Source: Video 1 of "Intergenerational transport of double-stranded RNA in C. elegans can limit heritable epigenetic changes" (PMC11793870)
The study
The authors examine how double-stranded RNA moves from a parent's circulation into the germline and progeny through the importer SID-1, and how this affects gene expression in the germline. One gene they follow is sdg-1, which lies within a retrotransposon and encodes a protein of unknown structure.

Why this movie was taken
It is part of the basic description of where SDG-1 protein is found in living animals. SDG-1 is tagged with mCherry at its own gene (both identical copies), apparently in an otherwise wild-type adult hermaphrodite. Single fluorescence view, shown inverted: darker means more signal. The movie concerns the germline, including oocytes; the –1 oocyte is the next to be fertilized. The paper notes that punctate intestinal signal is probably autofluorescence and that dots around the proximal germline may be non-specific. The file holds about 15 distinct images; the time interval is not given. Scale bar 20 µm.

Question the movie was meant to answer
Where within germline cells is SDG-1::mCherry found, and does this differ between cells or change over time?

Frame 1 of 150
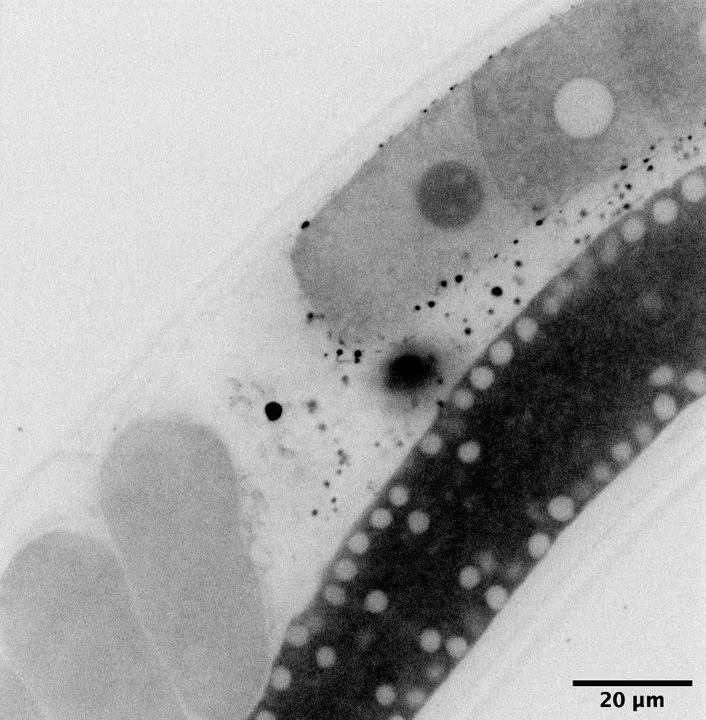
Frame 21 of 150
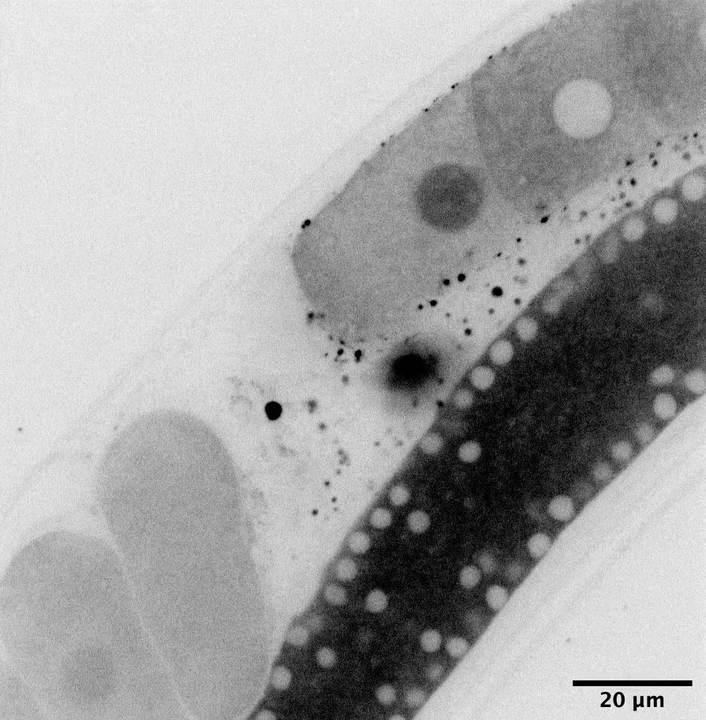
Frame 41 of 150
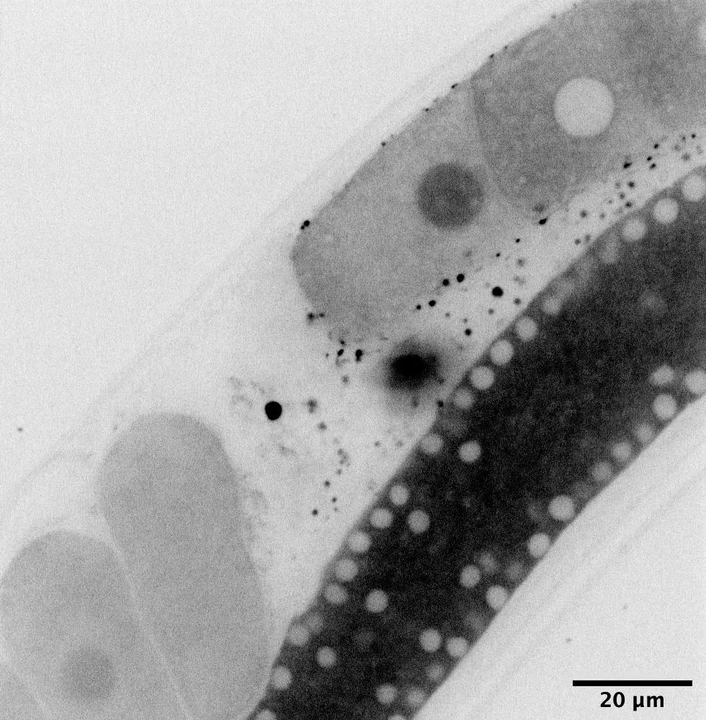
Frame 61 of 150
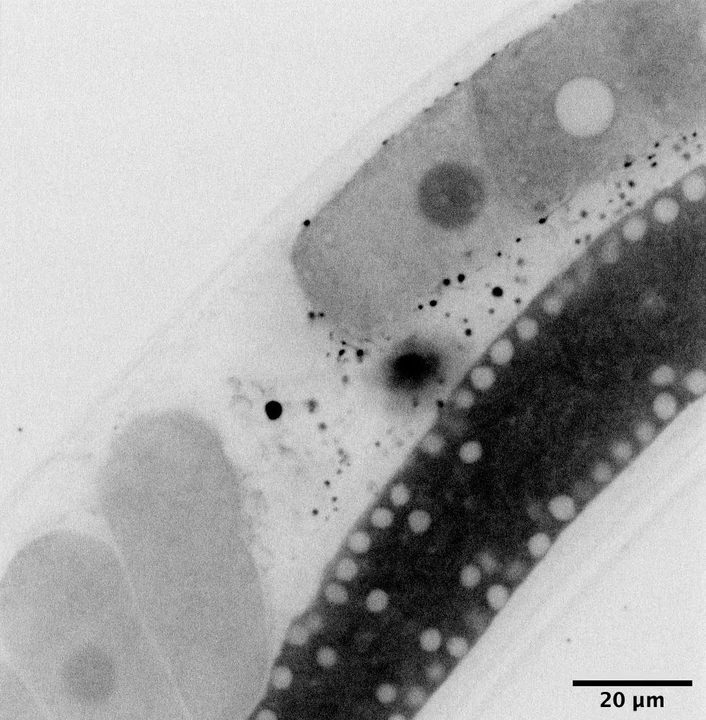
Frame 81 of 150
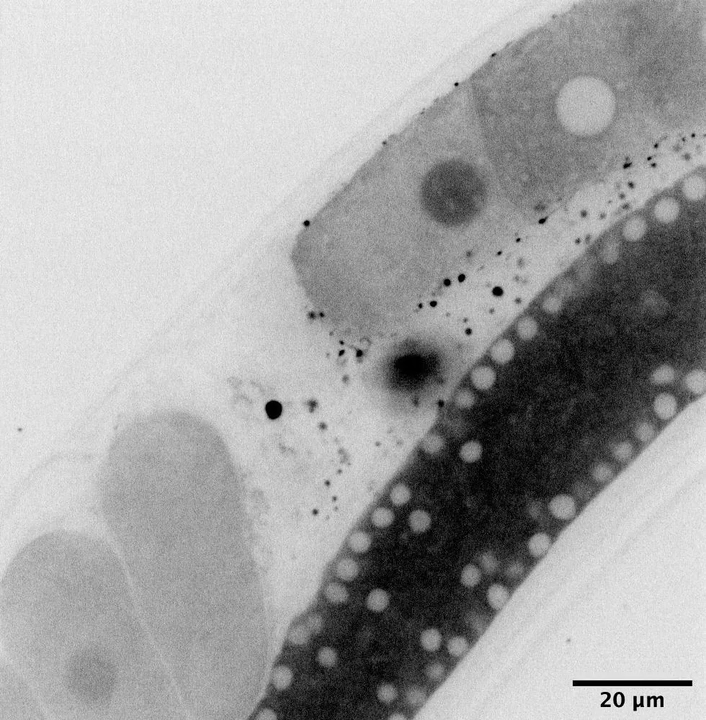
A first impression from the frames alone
Neighbouring oocytes partition SDG-1 oppositely, with no intermediate state. Seen in every sampled image: the –1 nucleus is darker than its cytoplasm, while the –2 nucleus is clearly paler than its own. The difference falls between adjacent cells, which suggests a switch tied to oocyte position or maturation. The –1 nucleus also lies at the rear of its cell, near –2; in C. elegans the oocyte nucleus is known to move away from the spermatheca before maturation. Inference: the switch accompanies maturation. No oocyte was seen switching, and this is one gonad.

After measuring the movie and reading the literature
Ripening worm egg admits SDG-1 to its nucleus
In two worms, the egg next in line for fertilization was seen with the tagged protein SDG-1 concentrated in its nucleus while the egg behind kept it out; the paper already reports this and links it to the opening of the nuclear envelope as the egg matures.

A C. elegans oocyte waits with an intact nucleus until sperm signals trigger maturation; the envelope then opens and the cell is ovulated (established knowledge). The first reader saw SDG-1::mCherry filling the nucleus of the next oocyte in line while the neighbour behind keeps it out.

Three things are untested. No movie has an envelope or chromosome marker. None shows an oocyte without sperm. The main change falls in an unfilmed gap.

The observation is real. In 15 of 15 distinct images the –1 nucleus is 1.76–1.88 times its cytoplasm and the –2 nucleus 0.50–0.52 times. Adjacent cells in one plane with opposite signs rule out focus, bleaching or display as the cause.

The other movies separate position from maturation. Videos 2, 3 and 4 register as one animal. In Video 2 the –1 oocyte excludes SDG-1 in 13 of 13 images; in Video 3 it is enriched in 4 of 4; in Video 4 it starts enriched, fades from 1.24 to 1.05 and is ovulated. So –1 position is not enough, and in the one oocyte that can be compared before and after, the change comes shortly before ovulation. That it is the same oocyte is inferred. A small nuclear rise at the end of Video 2 may be the onset, so 'no intermediate state' is not established.

Does the envelope open first? The evidence is mixed. Enriched nuclei shrink in 2 of 2 animals, and zygote pronuclei vanish as SDG-1 floods in. The enriched nucleus has a blurred edge in Video 1, but not in Video 3, where it is about as sharp as its neighbour. Regulated entry before opening therefore stays possible, about 25%.

The source paper already says this: its text, Video 1 legend and Figure 7D (n=3) describe SDG-1 moving into the –1 nucleus and link it to envelope breakdown. A 2026 preprint repeats it. Tubulin and an inert GFP tetramer behave alike in –1 oocytes, explained by organelles crowding the cytoplasm.

What remains is small. The 1.5–1.9-fold enrichment is above the crowding prediction of 1.3–1.4, hinting at binding or import, but display scaling is unknown and the ratio falls again in Video 4.

Verdict: observation confirmed; a link to maturation is likely in two animals, with reversal in one; the mechanism is untested. It is the published point of this movie, so interest is low.

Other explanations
1) Regulated import, or lost export, before the envelope opens: about 25%. For: fairly sharp, round enriched nucleus in Video 3; ratio 1.5–1.9 is above the 1.3–1.4 predicted from organelle crowding; exclusion needs the sdg-1 coding sequence. Against: nuclear shrinkage, and flooding at mitotic breakdown in the zygote. It too would be a maturation-linked switch. 2) Position alone: about 2–3%; the Video 2 –1 excludes in 13 of 13 images. 3) Optical, display or autofluorescence artefact: about 1%; opposite signs in adjacent nuclei in one plane. 4) Free mCherry: about 1–2%; the reporter lacking sdg-1 is nuclear throughout the germline, unlike –2 here.

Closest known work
PMC11793870 (source, passages opened): same observation, same explanation. PMC13277809 (2026 preprint, passages opened): SDG-1::mCherry excluded from non-dividing nuclei until envelope breakdown in –1 oocytes; same claim, later. PMC11042349 / PMC11222656 (passages opened): in C. elegans –1 oocytes, tubulin and an inert GFP tetramer are excluded and then concentrate in the nuclear volume at breakdown; 1.2-fold for tubulin in nocodazole, 1.3–1.4 predicted by crowding. Same behaviour, different proteins, lower ratio. The source cites CSR-1b as nuclear in –1 oocytes; that paper was not found or opened. Left as new: only the ratios, and the excluding-then-enriched record of one oocyte.

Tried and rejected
Repeated frames, drift, focus and bleaching as cause. Position-only switch. Blurred edge as a general sign of envelope opening: held in Video 1, failed in Video 3. Rearward nuclear migration before the switch: no clear trend beyond animal drift. Video 4 fourth-image ratio: contaminated. Focus change as the reason for the last Video 2 rise: intestine texture steady, but local change not excluded.

